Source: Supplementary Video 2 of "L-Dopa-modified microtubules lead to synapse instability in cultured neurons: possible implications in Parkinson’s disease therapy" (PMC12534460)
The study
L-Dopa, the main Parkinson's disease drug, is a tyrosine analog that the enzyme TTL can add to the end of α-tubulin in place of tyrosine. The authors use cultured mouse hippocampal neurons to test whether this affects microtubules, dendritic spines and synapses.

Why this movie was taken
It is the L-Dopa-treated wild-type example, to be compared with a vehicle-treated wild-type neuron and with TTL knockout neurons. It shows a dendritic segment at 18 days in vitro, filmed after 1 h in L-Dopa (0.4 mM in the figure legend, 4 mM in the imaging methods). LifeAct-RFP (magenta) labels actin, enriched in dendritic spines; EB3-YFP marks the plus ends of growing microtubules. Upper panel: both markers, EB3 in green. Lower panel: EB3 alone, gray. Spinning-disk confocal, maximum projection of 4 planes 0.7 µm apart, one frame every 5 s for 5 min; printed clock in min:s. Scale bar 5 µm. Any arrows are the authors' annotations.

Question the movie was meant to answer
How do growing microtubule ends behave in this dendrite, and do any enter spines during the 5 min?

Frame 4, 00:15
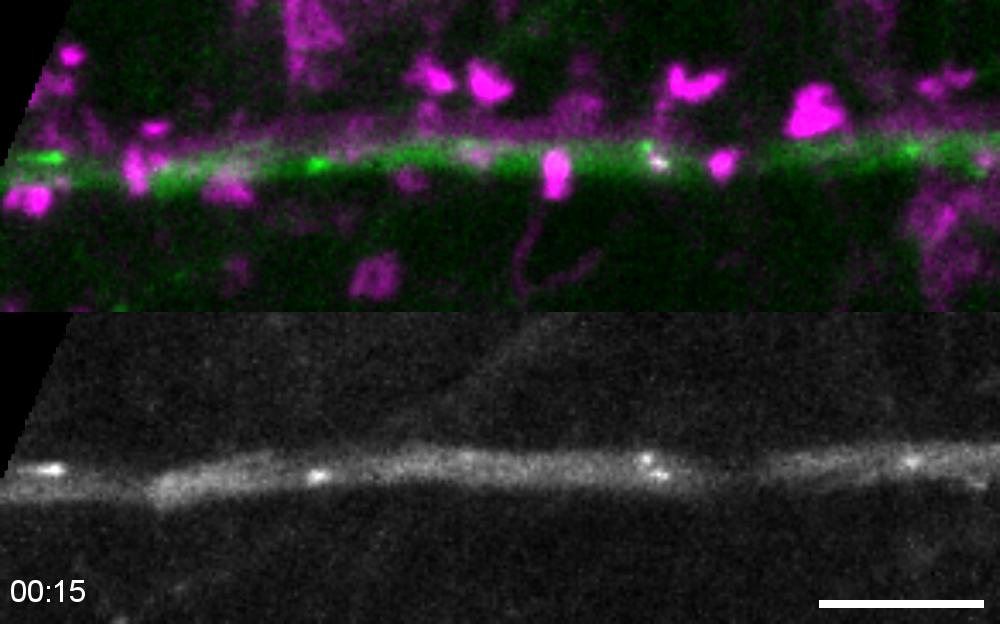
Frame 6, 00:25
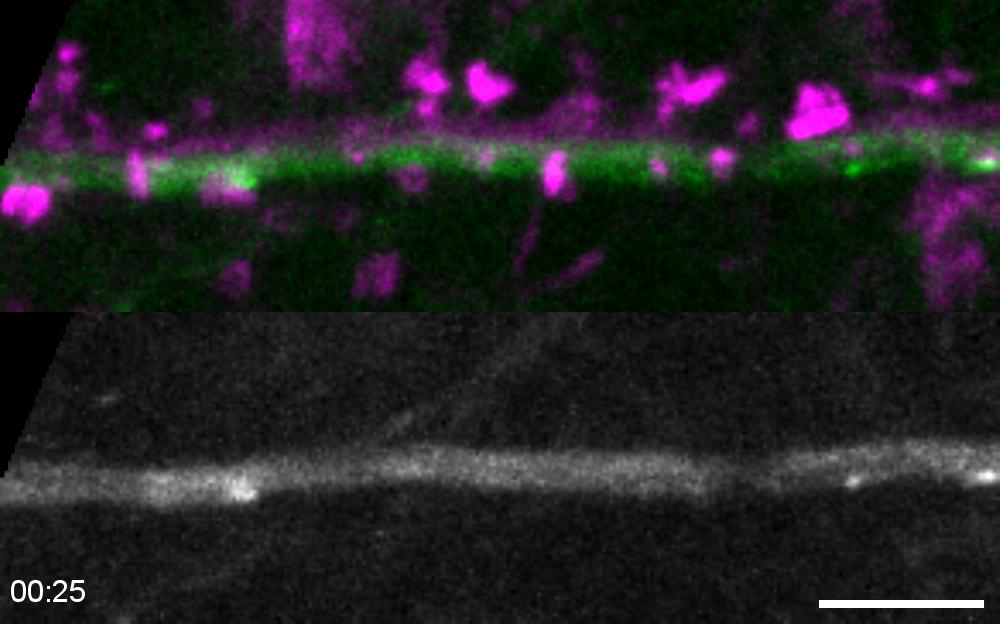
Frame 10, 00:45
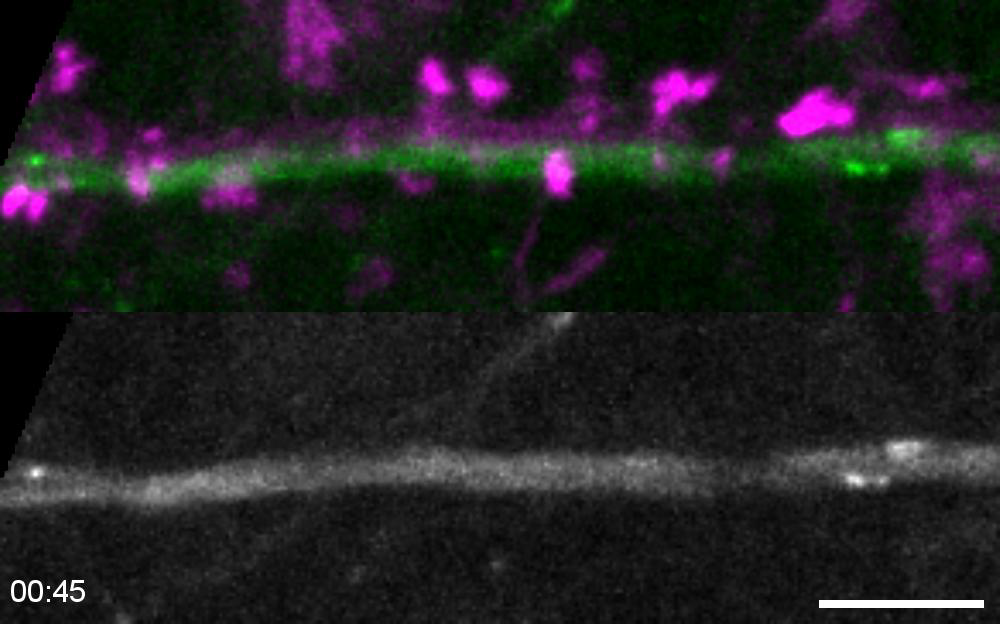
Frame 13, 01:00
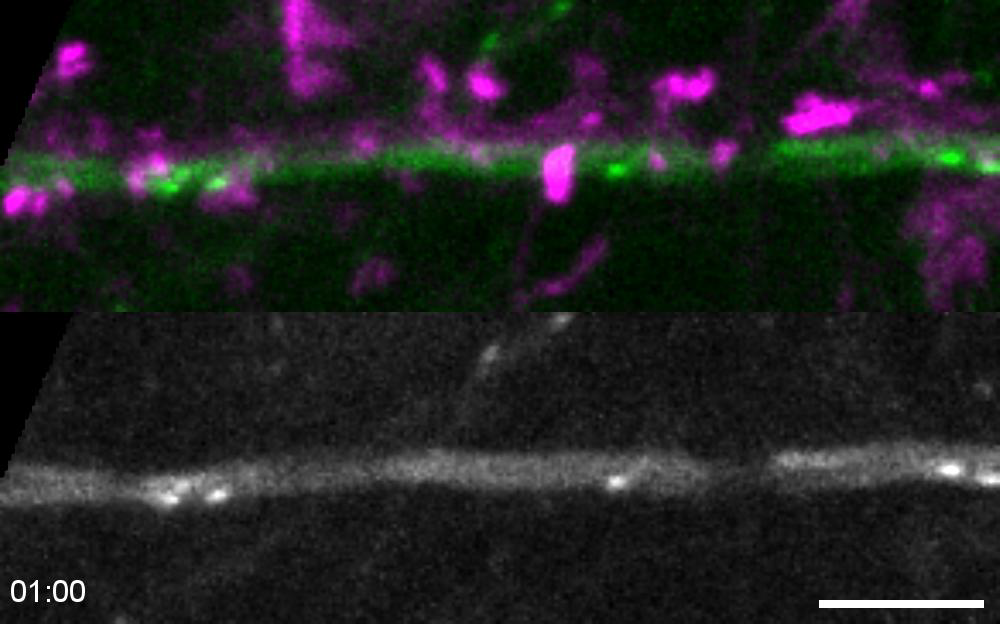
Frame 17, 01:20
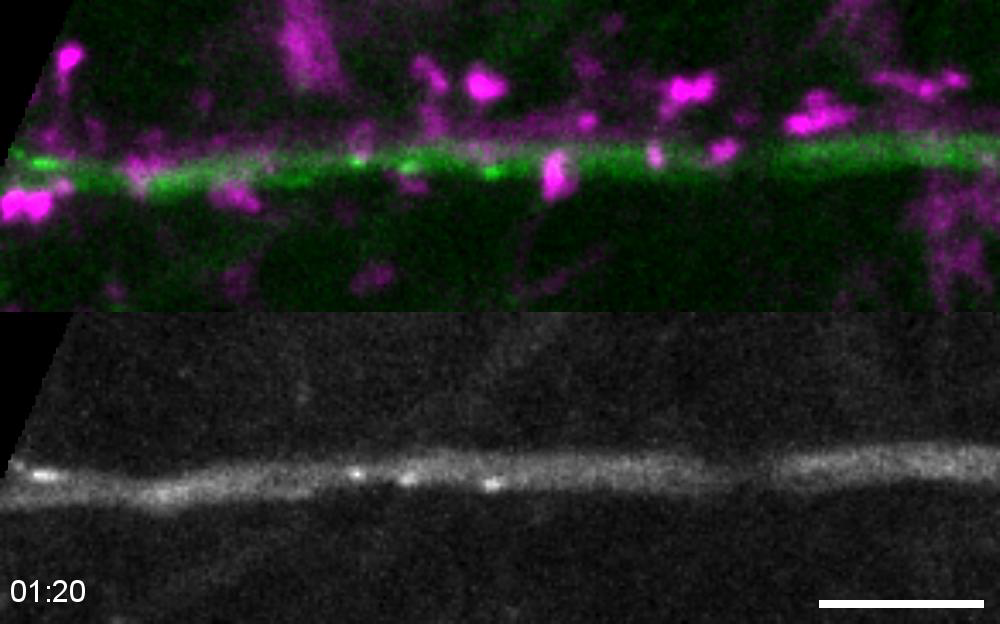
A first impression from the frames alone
A second recurrent stall site in the shaft coincides with the base of the spine that is later entered. Seen: bright EB3 repeatedly collects or is lost within about 1 µm of the same shaft position at 00:05, 00:40, 00:50, 01:00-01:05, 02:05, 03:15 and 04:05. At several of these times it juts slightly past the edge opposite the spine. Ends growing toward the near end slow or vanish here (00:25-00:45 and 03:00-03:20). Diffuse EB3 also steps up sharply here, for example at 00:15. The notes treat these events separately and highlight only the thin stretch. Inference: a local structure, such as an actin patch, organelle, bundle end or nucleation/rescue site, may hold or generate plus ends beside this spine minutes before entry, raising the local supply of ends. A bend or narrowing of the shaft could also do this.

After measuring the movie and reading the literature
Growing microtubule tips slow beside one spine
Beside the spine that a microtubule later enters, a few growing tips on the far edge of the dendrite slow down, but tips do not start or stop there more often than expected from how many pass through, so a special stopping site is not shown.

The reader proposed that a shaft position at the base of the later-entered spine repeatedly holds or generates growing microtubule ends, mainly on the opposite edge. The decisive test goes against it: within 1 µm lie 6 of 40 scored ends against 4.5 expected from local comet number (p=0.29), and 3 of 37 starts against 4.1 (p=0.80). Power is low, with one site picked after viewing, so a modest effect is not excluded.

What is seen is smaller. Bright EB3 is near the site at all seven listed times, but only about four include a comet lost or held there. One is a start, one is unresolved, and at 02:05 the comet slows and continues leftward for almost 4 µm. Diffuse EB3 nearly doubles across 1.2 µm without a change in width, at a bend whose outside is the lower edge. Far-off-axis and stationary spots occur as often elsewhere.

One measurement favours the reader: leftward comets in the lower half take slower steps here (six steps, 5.1-12.0 µm/min, against a median of 13.1 elsewhere; p=0.004). These six steps come from a few comets and a region chosen afterwards, so this is a hint in one dendrite.

The simplest account is a bend plus a step in microtubule density, thickness or focus, which brings more and brighter comets; tilt could shorten projected steps (inference; no z data). The main rival is an actin patch beside the site that fades about three-fold over three minutes. Such patches are known at spine bases, lack microtubules, and have been proposed to block or redirect growing ends (PMC6669925). But nearby ends are as frequent after fading as before, 3 of 23 against 3 of 20, and the channels appear offset by about 0.7 µm, so fine actin/EB3 overlap in this merged movie should be read with care.

The link to spine entry is not supported: before the first arrow, comets come along the upper edge from the left, and faint EB3 is already above the shaft at 01:50-02:50.

Among six arrowed spine bases in Videos 1, 3 and 4, one has a borderline excess of ends and none an excess of starts. The paper reports dendrite-averaged dynamics and percent of spines invaded, with no map of ends against spines. I rate this a weak single case of a known idea; the cause is untested.

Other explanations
1. Actin patch as a partial barrier (about 25%; mechanism untested). For: a LifeAct patch just left of the site early on (mean 176 in f1-6, 52 in f37-42); the f7-9 comet halts beside it; microtubule-free shaft patches at spine bases are known. Against: near-site ends do not fall as the patch fades, 3 of 20 in f1-24 and 3 of 23 in f25-58; a comet passes; other actin signals also dim, mostly less. Caution: actin seems displaced about 18 px up and 13 px right of EB3 (0.55, 0.4 µm): cross-correlation peak 6.6 SD, zero shift -0.7 SD, similar in four half-splits; static offset -19 px. Misregistration is inferred. Corrected, the patch lies at the lower EB3 edge near (125,188), still next to the site.

2. Nucleation/rescue site or bundle end (about 7%). For: a rightward start at f11, others near f48; the step. Against: starts 3 of 37 vs 4.1 expected; comets cross; no gamma-tubulin or stable-microtubule marker, so it cannot be tested here.

3. Noise or display only (about 8%). For: no excess of ends or starts, post-hoc site. Against: most individual comets are z 8-13 and last several frames.

Raising the supply of ends for spine entry: not supported. The first arrowed entry follows comets coming along the upper edge from the left (f40-45, 21>61>92>118>135>147), one case.

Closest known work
Nearest: PMC6669925 (van Bommel 2019), opened in passages. F-actin patches in shafts of cultured hippocampal neurons, often at spine bases, devoid of microtubules; the authors speculate that they block newly growing microtubules or redirect them into spines, and cite Schätzle et al. 2018 for more spine-base actin correlating with more entry. Same: cell type, place, proposed obstacle. Differs: no mapping of comet ends in the passages read; lysosomes are the cargo that stalls. Left as new here: only a hint, in one dendrite, that tips slow on the edge opposite an entered spine.
Schätzle 2018: searched for, not found in the open set; known only through PMC6669925, and it may already contain this.
PMC6168249, opened in passages: LifeAct blobs stall where fly dendrites later branch; different organism, no comets.
PMC3214068, abstract opening only: dynamic microtubules enter spines.
PMC7067398, abstract opening only: nucleation sites at fly dendrite branch points.

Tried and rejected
- Low-threshold detection (773 spots, 112 tracks): mostly noise links, discarded.
- One run returned nothing and was redone.
- Excess of ends or starts after density correction: not found.
- More ends while the actin patch is bright: not found, 3 of 20 vs 3 of 23.
- Jutting or stationary spots unique to the site: no.
- Full barrier: no; comets cross on both edges.
- Seven stalls: no; 02:05 passes, 00:50 is a start, 01:00-01:05 unresolved, 04:05 mixed.
- Direct actin/EB3 overlap: not used, because of the channel offset.
- 'Minutes before entry': weakened; faint EB3 above the shaft at f23, f26 and, fainter, f30-35, before the first arrow at 03:35.
- Could not be run: z position or focus, volume marker, gamma-tubulin, ER or stable-microtubule markers.

